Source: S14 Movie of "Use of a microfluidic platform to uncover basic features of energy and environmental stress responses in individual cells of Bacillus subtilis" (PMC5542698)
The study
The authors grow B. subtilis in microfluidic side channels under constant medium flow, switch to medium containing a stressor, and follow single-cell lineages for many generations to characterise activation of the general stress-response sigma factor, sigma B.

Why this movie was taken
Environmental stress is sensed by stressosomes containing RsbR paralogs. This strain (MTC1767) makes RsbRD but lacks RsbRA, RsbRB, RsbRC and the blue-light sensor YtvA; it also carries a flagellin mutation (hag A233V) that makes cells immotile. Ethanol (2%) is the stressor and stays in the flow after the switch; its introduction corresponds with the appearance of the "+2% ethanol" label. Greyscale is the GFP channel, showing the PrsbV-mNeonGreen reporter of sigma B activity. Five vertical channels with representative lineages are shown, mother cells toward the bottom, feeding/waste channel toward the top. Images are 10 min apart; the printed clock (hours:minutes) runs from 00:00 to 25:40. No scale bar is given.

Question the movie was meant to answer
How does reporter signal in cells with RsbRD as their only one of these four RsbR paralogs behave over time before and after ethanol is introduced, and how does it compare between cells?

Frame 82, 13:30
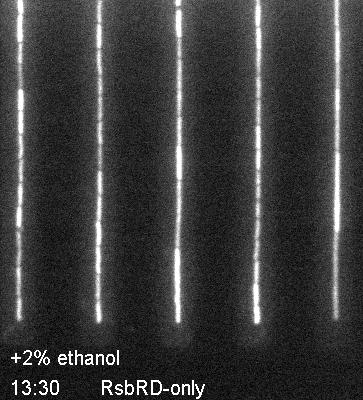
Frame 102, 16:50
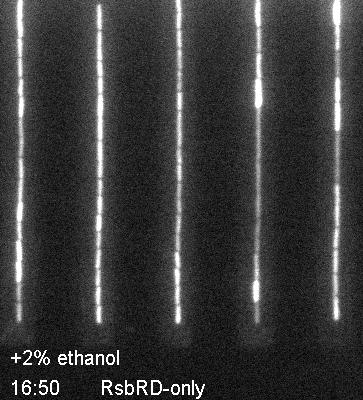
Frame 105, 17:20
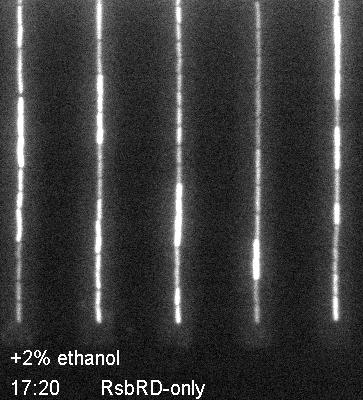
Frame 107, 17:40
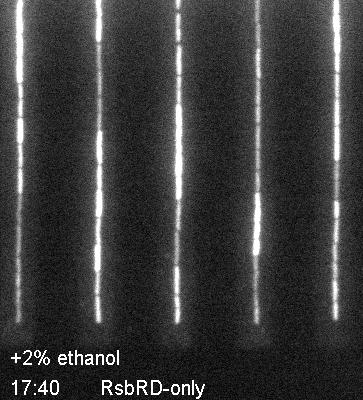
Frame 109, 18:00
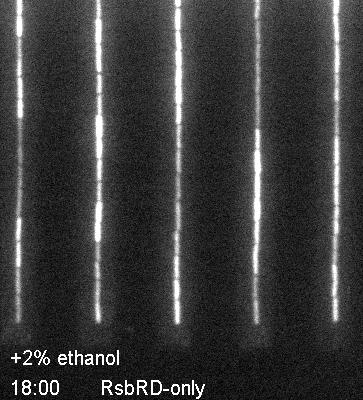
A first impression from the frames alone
Repeated, unsynchronised sigma B pulses persist for over 14 hours after one shared burst. The frames show every file brightening together at 09:10-09:30 and fading by 10:10-10:40. Separate stretches then flare at different times until 25:40, although ethanol is constant. Per the notes, the companion wild-type and RsbRA-only movies give one shared pulse. RsbRD-only stressosomes therefore seem to turn a constant input into a stochastic pulse train. Inference: incomplete resetting leaves a RsbT leak near threshold, and RsbW-RsbV noise sets the timing. Later work on the same strain reports repeated pulsing, so this is not wholly new. The combination with an initial shared spike is less settled.

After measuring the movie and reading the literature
Repeated stress flares in RsbRD-only bacteria under ethanol
Bacteria with only the RsbRD stress sensor respond together when alcohol arrives and then flare again at mostly separate times for hours; the effect is real, but the original paper already reports and plots it.

What cannot be settled comes first: the display is saturated after ethanol, there is no ethanol-free or other-dose RsbRD movie, and no upstream protein is imaged. Mechanism and pulse-frequency claims are therefore untested here.

What is seen: RsbRD-only cells answer ethanol together, then separately. The mean mother signal triples from frame 50 to 58 and falls by frames 66-71, peaking at frame 58 or 59 in 5 of 5 files. Later, with empty-slot frames masked, 5 of 5 mother lineages show at least two further peaks, 14 in all (3 of 5 at a stricter threshold). Timing is mostly unshared: mid-file correlation is nil, mother-cell correlation weak (0.15, p=0.058). Small shared fluctuations occur in other runs too.

The flares are biological. At 16:50 one cell in file 4 lights up between dim neighbours and becomes a bright expanding stretch while background is flat. Growth near the base differs by at most about 12% between bright and dim periods, while signal differs 1.27-1.89-fold, so dilution alone does not suffice.

Controls place it. At least two later peaks appear in 8 of 8 RsbRC-only and 3 of 4 RsbRB-only lineages, but in 0 of 7 wild-type, 0 of 8 RsbRA-only and 0 of 4 ΔrsbU lineages. Single late peaks do occur in 6 of 7 wild-type and 3 of 8 RsbRA-only lineages, so "one shared pulse" is only approximately right. The behaviour is not special to RsbRD.

Against a simple ethanol-driven reading: RsbRD mothers flare before ethanol (6 events in 4 of 5 files; one is a cell that stopped growing and vanished). Ethanol doubles absolute but not relative fluctuation, and higher pulse frequency is not shown.

The observation is confirmed. The interpretation is partly supported: stochastic pulses under continued ethanol fit, and a circuit model offers a route from single to stochastic pulsing, but RsbT leak, RsbX and RsbW noise are inference.

It is not new. The source paper describes the hybrid response, states that the sustained phase consists of repeated single-cell peaks, and plots it in Fig 4, with S4, S7 and S8. The 2022 follow-up found the repeats again but not the initial ethanol spike, and asked whether sustained RsbT release causes the pulsing. That failed repeat is the real uncertainty about the spike-plus-repeats combination, and it is also published.

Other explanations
(1) Focus, lamp or display scaling: about 3% as main cause. These should change whole files together; the flares are local. Saturation is real but would flatten pulses, not create them.
(2) Growth or dilution alone: about 4%. Rise slopes alone do not exclude it (0.04-0.29 per 10 min against growth 0.23). Growth is slightly slower when bright in 3 of 5 files and equal in 2, at most about 12%, too little for 1.27-1.89-fold signal differences. Growth was measured over the lowest 5-90 px, not for each mother cell.
(3) Shared flow or ethanol changes: explain the burst; about 5% as sole cause of later flares. A small shared part remains possible (p=0.058). The curated RsbRD mean in the paper (n=20) has a hump near 480 min that is much weaker in the full set of 80.
(4) Ethanol-independent spontaneous pulsing: partly true (5 of 6 pre-ethanol events not explained by a lost cell). Level and absolute fluctuations rise after ethanol, but relative fluctuation does not, and no ethanol-free RsbRD movie of equal length exists.
(5) Cell loss or replacement at the base producing false peaks: tested by masking gaps (0-5 frames per RsbRD file); 5 of 5 still have at least two peaks. It does affect one pre-ethanol event.

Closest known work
Nearest: the source paper PMC5542698 (opened), same movie, same claim; nothing in the core observation is left as new. PMC9765535 (passages opened): same strain MTC1767 and 2% ethanol; repeated responses and inter-peak interval histograms (Fig S7 legend), but no initial spike after several repeats; in NaCl RsbRD gave an initial synchronous response plus stochastic repeats; asks whether sustained RsbT release causes stochastic pulsing. PMC10431680 (passages opened): stochastic model in which effective RsbV dephosphorylation rate moves the circuit from single pulse to stochastic pulsing to oscillation. PMC10900884 (passages opened): fitness with transient or repeated responses. PMC7031267 (abstract opening only): stochastic sigma B pulsing in biofilms.

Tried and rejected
Core-pixel intensity (saturated). My first peak counts without gap masking, replaced by; they had given 2 of 7 wild-type lineages with two late peaks from frame 67 on. Ethanol raising pulse frequency: not established (relative-prominence rate 0.133 before, 0.113 per hour after; >=15-unit rate 0.133 to 0.184). Ethanol raising relative variability: came out against (CV 0.23 to 0.22). Rise slope as an exclusion of dilution: inconclusive. Full independence between files: not shown. Strictly one pulse in wild type and RsbRA: not so, single late peaks in 6 of 7 and 3 of 8 lineages. Synchrony controls are themselves imperfect: RsbRA 0.126, p=0.013 and ΔrsbU 0.21, p=0.034 after detrending, so small shared fluctuations occur in other runs. Pre-switch growth estimates for wild type and RsbRC had few valid fits and were not used. Not runnable: unsaturated data, per-cell tracking with the red channel, RsbRD at other doses, RsbX variation.

